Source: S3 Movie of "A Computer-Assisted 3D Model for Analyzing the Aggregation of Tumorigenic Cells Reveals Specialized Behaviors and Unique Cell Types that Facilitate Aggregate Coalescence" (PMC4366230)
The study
The authors embed tumorigenic and non-tumorigenic human cells in transparent 3D Matrigel, collect repeated DIC optical sections over days to weeks, and use their J3D-DIAS 4.1 software to reconstruct and motion-analyse cells and the aggregates they form.

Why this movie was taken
It follows single cells in the space between two aggregates of the tumorigenic line MDA-MB-435-Br1, with no drug or antibody treatment mentioned. The frames are computer reconstructions, not raw images or fluorescence, in a single view. The two wire-mesh objects are aggregates (blue-green at left, white-grey at right); in the paper, aggregates are traced automatically. Solid objects are individually traced: green is one cell, red is another cell, yellow is a filopodium. Colours are assigned codes and do not report any molecule. In the paper, z-series were generally taken every 30 min; the movie's frame interval and culture time are not given, and no clock or scale bar is seen in the frames supplied.

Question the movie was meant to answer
How do individual cells in the space between two neighbouring aggregates behave over time, and do the aggregates' shapes or positions change?

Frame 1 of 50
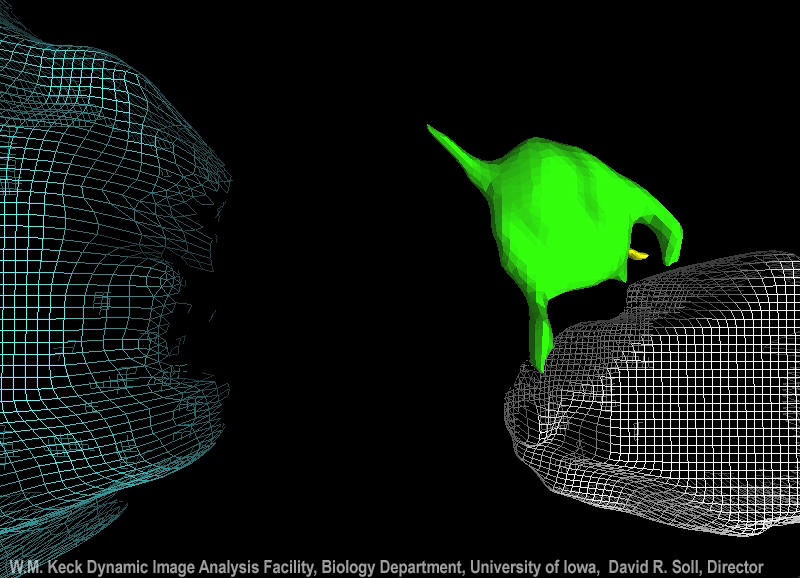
Two aggregates of tumorigenic MDA-MB-435-Br1 cells lie apart in Matrigel, a basement-membrane gel rich in laminin and collagen IV, with one traced cell in the gap between them. In other 3D cultures, cells move through such gel by pushing out actin-based protrusions, gripping matrix or neighbours through integrins and cadherins, and pulling with actomyosin. Aggregates can enlarge by division, by recruiting cells or by merging. The movie asks whether single cells in the gap merely wander, join one aggregate or link the two, and whether the aggregates change shape or approach each other.

At the start the aggregates are clearly separate. The cell is extended and multipolar, and lies much nearer one aggregate. Two tapering processes reach down toward that neighbour, one apparently meeting its surface, while a third points away into the gap, broadly toward the distant aggregate. A short filopodium projects beneath the cell's arching process. This shape suggests a cell probing or anchored on several sides, probably adhering to its near neighbour, although a single view cannot prove contact in depth. Whether it came from that aggregate or arrived from the gel is unknown. The second traced cell is not yet visible, and no movement can be judged from one frame.

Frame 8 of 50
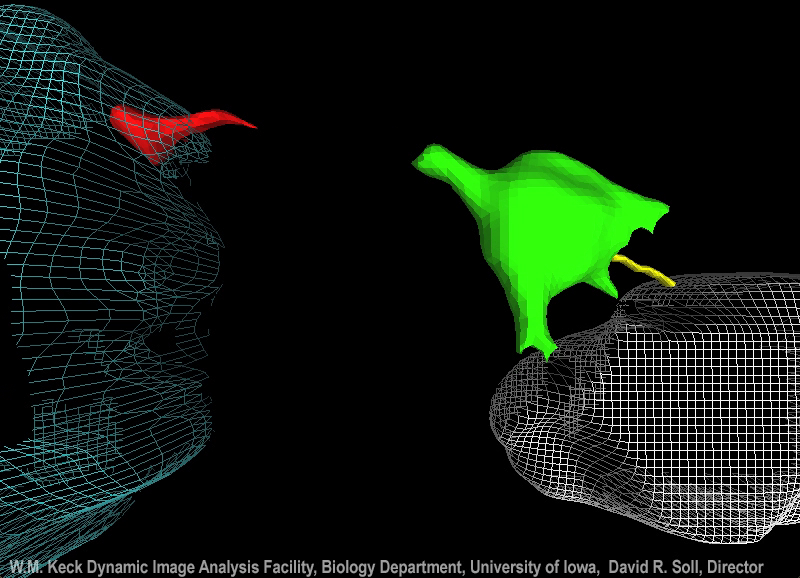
The gap cell is holding its position while reworking its grip on the near aggregate. Its filopodium lengthens early from a stub until its tip appears to meet that aggregate, then persists. In other cells, filopodia grow by actin polymerising in bundles and usually withdraw unless their tips adhere, so this persistence suggests attachment, though depth contact remains unproven. The lower process also stays, its end at times splayed like a foot, while the arching process straightens, shortens and keeps changing shape, and a small new process forms beneath the filopodium. Some protrusions are thus probably anchored while others still probe. The process facing the distant aggregate thickens and blunts at its tip, perhaps as cytoplasm and actin fill it.

A second cell now appears at the distant aggregate's shoulder and progressively extends a slender process into the gap, roughly toward the first cell. Whether it is leaving that aggregate or joining it is unclear. Neither cell has crossed, and the aggregates' outlines fluctuate without clear approach.

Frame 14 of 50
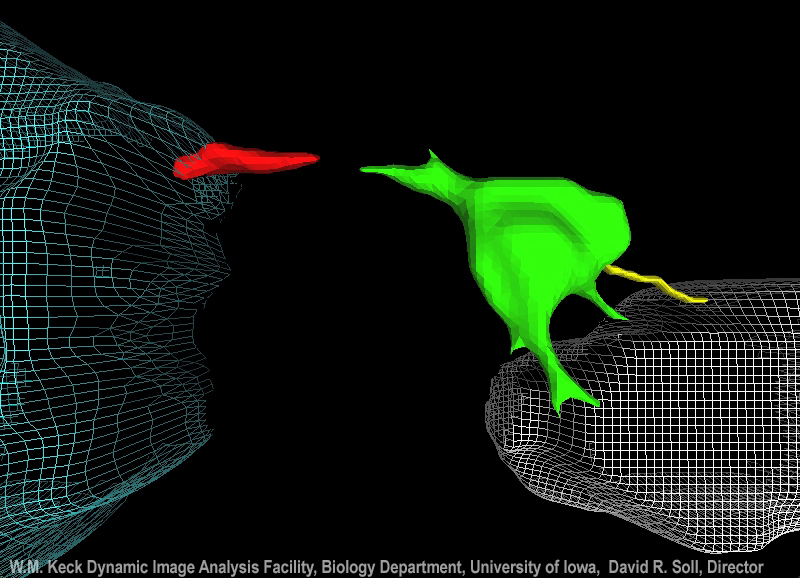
The two cells are now reaching toward each other from opposite aggregates, and most of the space between their tips has closed without the aggregates clearly approaching. The second cell supplies much of this by moving outward: its rear advances toward the aggregate's edge, leaving it short and compact, and then its front lengthens again into the gap. That sequence fits actin-driven protrusion alternating with actomyosin pulling up the rear, and favours emergence over joining, although its base still overlaps the aggregate.

The first cell's body largely stays put. Its gap-facing process forks, blunts and re-sharpens with little net gain, then lengthens sharply at the end, suggesting repeated probing before a productive extension. Meanwhile its lower process spreads one prong farther over the near aggregate, the neighbouring stub becomes a slender process, and the filopodium persists. These are probably anchors that let it reach without letting go. The alignment might reflect matrix fibres under tension or a diffusible cue, neither visible here. The tips have not met.

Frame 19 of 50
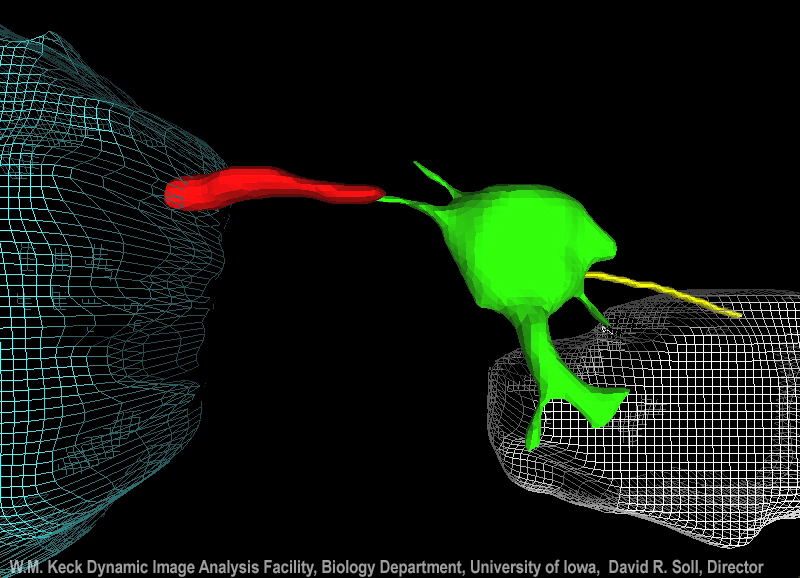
The two cells now appear to meet, forming a continuous cellular link between the aggregates. After a brief withdrawal by the first cell, both processes extend; their tips touch around frame 17 and stay together through frame 19. Lasting contact suggests adhesion, perhaps through cadherins, although one view cannot rule out overlap in depth.

After meeting, the second cell keeps lengthening while its rear stays within its aggregate's edge, and the junction shifts toward the first cell, whose process thins to a thread. This could mean tension on an adhered tip, or the first cell withdrawing cytoplasm as its partner advances.

The first cell's body rounds up and its lower process narrows into a stalk, consistent with cortical actomyosin contraction against held ends. One small basal spike is lost, but the foot broadens and puts out a second long prong, and the filopodium extends farther over the near aggregate, probably reinforcing its anchorage. The aggregates have not moved closer, so any pull has not yet displaced them.

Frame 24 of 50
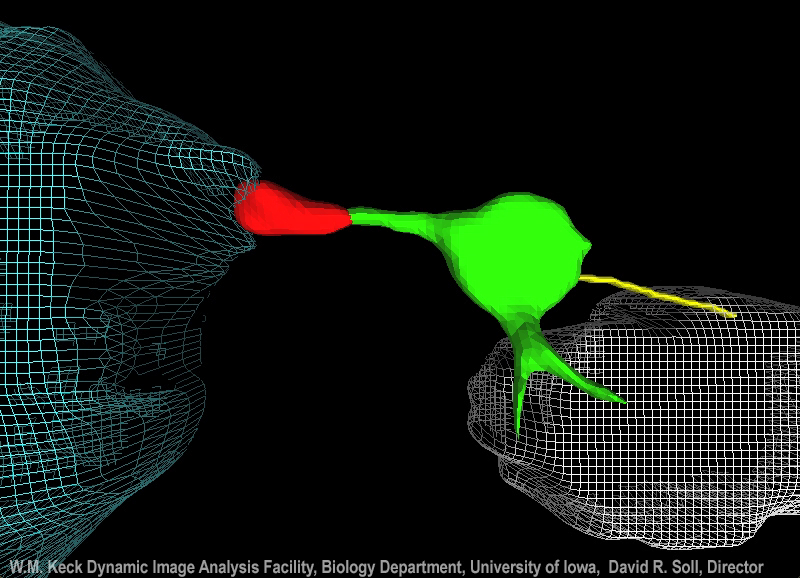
The cellular link now shortens while staying joined, and both aggregates begin to change beside it. The second cell keeps its tip against the first cell, and after frame 21 its rear abruptly moves up to the aggregate's edge, leaving a short, thick wedge about half as long. This fits actomyosin contraction pulling the rear toward an adhered front, although a jump within one frame could also come from how the buried rear was traced. The junction shifts back toward the distant aggregate as the first cell's process lengthens and refills, so its earlier thinning was not lasting withdrawal.

The distant aggregate's shoulder draws out into a blunt nose around the second cell's base, while its margin below stays put. Such local deformation suggests pulling through the link, although cells pushing outward there could also produce it. The near aggregate's facing end, which had held nearly still for the dozen frames before, steps into the gap at frame 20 and edges on, narrowing the gap by about 4%. That is small, but it comes only a few frames after contact, as pulling would predict.

The first cell drops its free spike and then its small basal spike, and its foot narrows into two tapered prongs. These prongs and the filopodium persist, probably as load-bearing anchors.

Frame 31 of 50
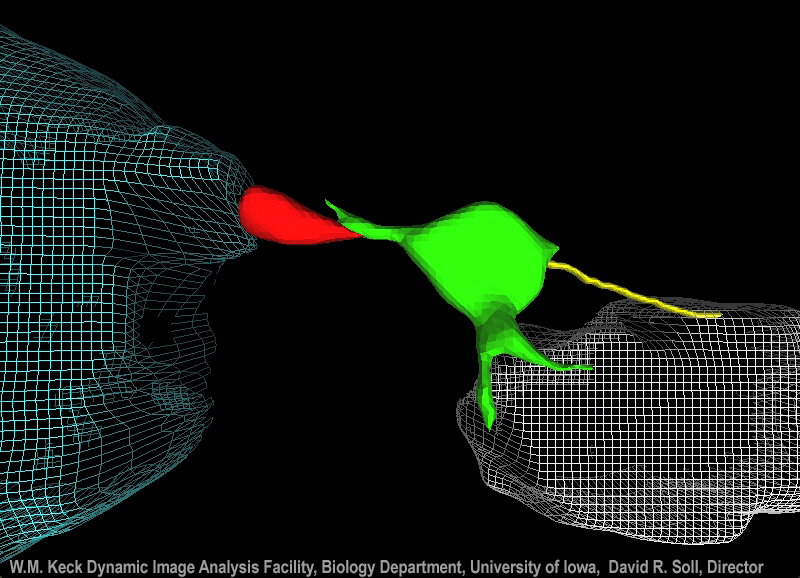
The link is being remodelled under probable tension, and it breaks briefly before re-forming. The cells stay joined through frame 27. In frame 28 the second cell is shorter, the first cell's process has thinned to a thread, and clear space separates them. In frame 29 the first cell's tip forks around its partner without quite touching, and by frame 30 the cells overlap again. This fits an adhesion that fails under load and is renewed by fresh protrusion, although a tip lying at another depth could mimic the break.

The first cell shifts modestly toward its partner without letting go of the near aggregate. Its rounded body stretches along the link, then becomes compact again slightly farther into the gap. The filopodium's tip changes position less than its base, so it lengthens slightly, as expected of a tether adhered at its tip.

The foot is less steady than persistent anchors would be. Its gap-side prong shortens in frame 25, is long again in frame 26, is missing only in frame 27, and is back by frame 28, while the other prong remains. So brief an absence may be quick release and re-extension, or a gap in the tracing.

The second cell's rear stays in the distant aggregate's nose, which persists but gains little reach. The near aggregate's facing end first slips back, then moves forward as contact is renewed, a net advance of only about 4% of the gap and close to its usual fluctuation.

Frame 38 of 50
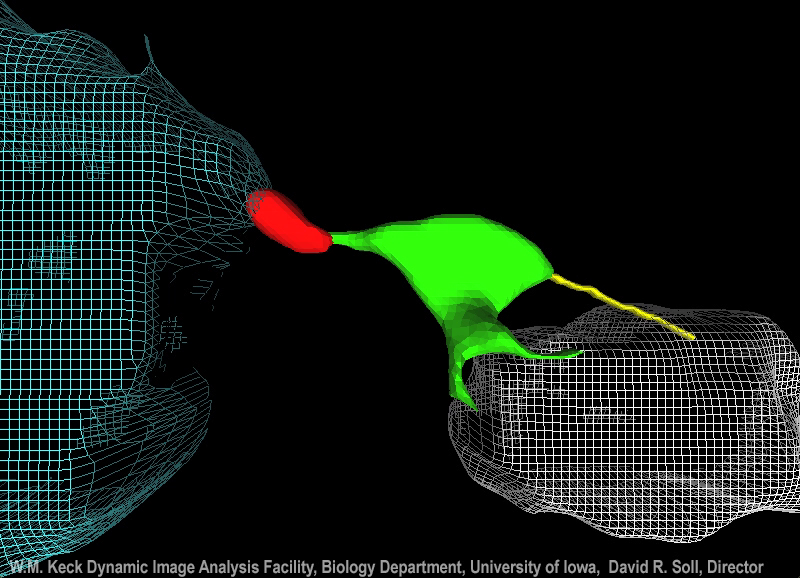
The two cells are tightening their link while repeatedly rebuilding the junction. The first cell's gap-facing process thickens and slides alongside its partner, whose end splits around it by frame 35. At frame 36 the process thins to a thread that passes beneath the partner with a visible gap and reaches close to the distant aggregate's nose; in frame 37 its tip meets the nose's edge in this view. It then pulls back, and by frame 38 the cells meet end to end. This fits adhesions lost and re-formed, with one brief probe past the partner toward the aggregate itself, although overlap in depth could mimic contact.

The second cell ends shorter and compact, its rear capped by the distant aggregate's nose, which now tapers smoothly toward it. The first cell changes from rounded to drawn out between the junction and its filopodium. Together these shapes suggest actomyosin tension along the whole chain.

The foot shifts toward the gap with the near aggregate's end, probably still attached. The filopodium's tip moves back toward the cell, weakening my idea of a fixed tether: it may be slipping or following the surface. The near aggregate keeps advancing, and the gap is now roughly a seventh narrower than when the cells first met. That exceeds the outlines' fluctuation, but it is not yet proof of pulling.

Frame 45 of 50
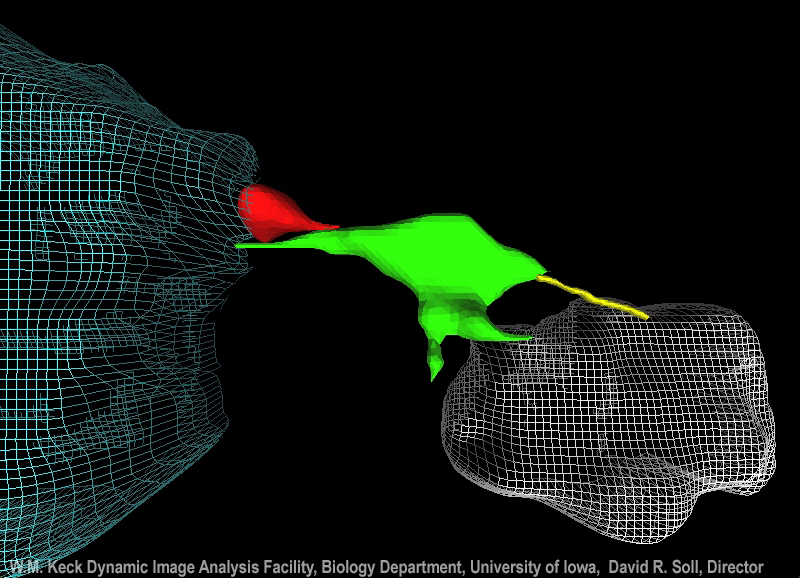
The first cell now appears to span the gap by itself, while its hold on the near aggregate loosens. The cells begin in broad end-to-end contact; around frame 43 the second cell draws out a thin process that slides along its partner, and by frame 45 the first cell's process lengthens sharply beneath it to reach the distant aggregate's edge. This suggests one actin-rich process gaining a new foothold, though overlap in depth is possible.

The first cell's body and stalk shift toward the gap as its gap-side prong pulls free of the near aggregate. The other prong and the filopodium persist but shorten, consistent with trailing adhesions slipping or contracting.

The near aggregate's far end draws inward much more than its facing end advances, so it is compacting, perhaps while being pulled. The distant aggregate's flank below the link fills out, narrowing the gap there, yet its nose retreats slightly with the second cell. Pulling through the link therefore cannot alone explain the change; cell rearrangement inside the aggregates probably contributes.

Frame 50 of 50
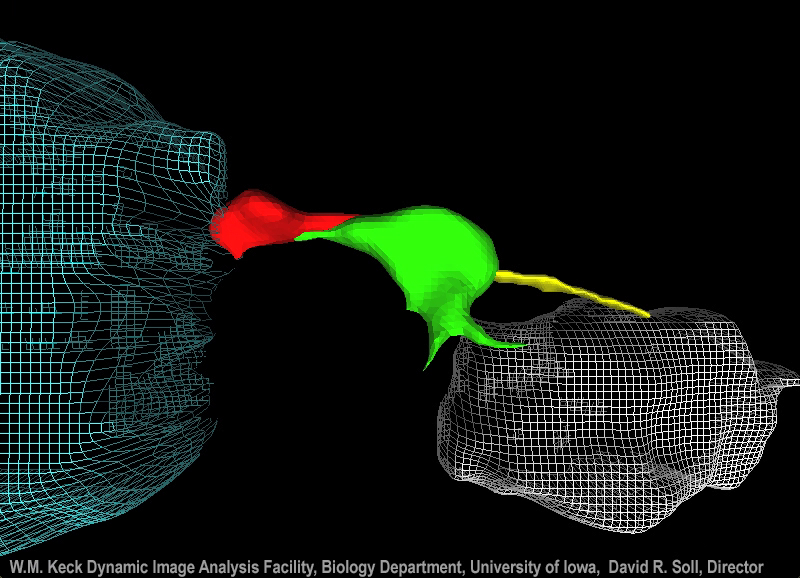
The first cell's solo bridge proves temporary, and the link ends as a two-cell chain again. Its process overlaps the distant aggregate's edge through frame 47. In frame 48 only its tip still lies near that edge and a gap opens beside its partner; in frame 49 it touches neither, so no cell visibly joins the aggregates. That foothold probably failed under tension or never fully adhered. By frame 50 the second cell's traced outline has more than doubled and extends along the first cell's process, restoring apparent contact. Its rear lies exposed at the aggregate's edge as the nose retreats, so more of it has probably emerged, although a second cell joining within the same outline could look alike.

The first cell retracts its filopodium-bearing shoulder and rounds up. The filopodium lengthens while its tip stays nearly in place, again resembling an adhered tether, and one prong stays on the near aggregate.

That aggregate intermittently shows a slender extension at its far end, so its boundary is still active. The aggregates end unmerged and no closer over this interval: the chain may carry tension, but over these frames it does not draw them together.

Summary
Individual cells connect two separate aggregates by probing, adhering and probably pulling. In frames 1-8, the first cell sits by the near aggregate, keeps several processes there and lengthens a filopodium over it. A second cell appears at the distant aggregate and extends toward it; the tips face each other by frame 14 and apparently meet at frame 17. By frame 24 the second cell has shortened beside a nose drawn out from its aggregate. The junction then slips, forks and re-forms, opening briefly in frames 28-29 and 36. The first cell reaches the distant aggregate alone in frames 45-47 and withdraws; no link is visible in frame 49, and a two-cell chain is back at frame 50. Over the movie its body travels most of a body width into the gap, about twice as far as the near aggregate's end.

Actin protrusion, adhesion turnover and actomyosin contraction would explain this, but no molecule is shown. The nearest separation between the aggregates is unchanged until the cells meet, then falls by roughly a fifth between about frames 20 and 44, and then stalls. The aggregates do not merge.

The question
The movie answers this partly. The cells do not wander; they extend from opposite sides and form a link that breaks and renews (frames 14, 17-24, 28-30, 38, 50). Depth contact is unproven, and the second cell's origin in the distant aggregate is only probable. The aggregates also change: the distant one forms a nose that later retreats (24, 38, 50), and the near one shifts toward it while its far end draws in late (38-45). Most narrowing follows contact, which fits pulling, but there is no unlinked control of this line here, and narrowing stalls while the cells are still active.

In related cultures, a "facilitator" cell on a smaller aggregate meets a "probe" from a larger one, more cells join to form a cable, and the cable contracts and pulls the smaller aggregate in; a β1-integrin antibody blocked such cells in this line (PMC5338862). The two cells here resemble those opening steps, but no thick cable or fusion is seen. In the study's companion movie, aggregates of non-tumorigenic MCF-10A cells stay in place.

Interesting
1. The narrowing starts within a few frames of contact. Earlier, the near aggregate's end edges forward, mostly in frames 1-6, but the distant margin draws back, so the shortest separation holds. I am moderately sure of the timing, less of the cause, because other measures of the gap shrink slightly before contact and untraced cells could contribute. Laser-cutting the link while tracking beads in the gel would separate link tension from matrix tension; a fixed reference would exclude drift.

2. The cells align before touching (frames 8-14), as if guided. Strained matrix or a secreted cue could do this, but one pair may align by chance; my confidence is low. Many pairs could be scored for orientation, with matrix strain imaged and chemokine receptors or contractility blocked.

3. The filopodium is present in every frame while nearby prongs come and go, so it may be a longer-lived adhesion. Persistence is clear, but its role is uncertain, since its tip shifts with the aggregate's surface. Labelled actin, integrin and cadherin, followed by selective ablation, would show whether it adheres and bears load.

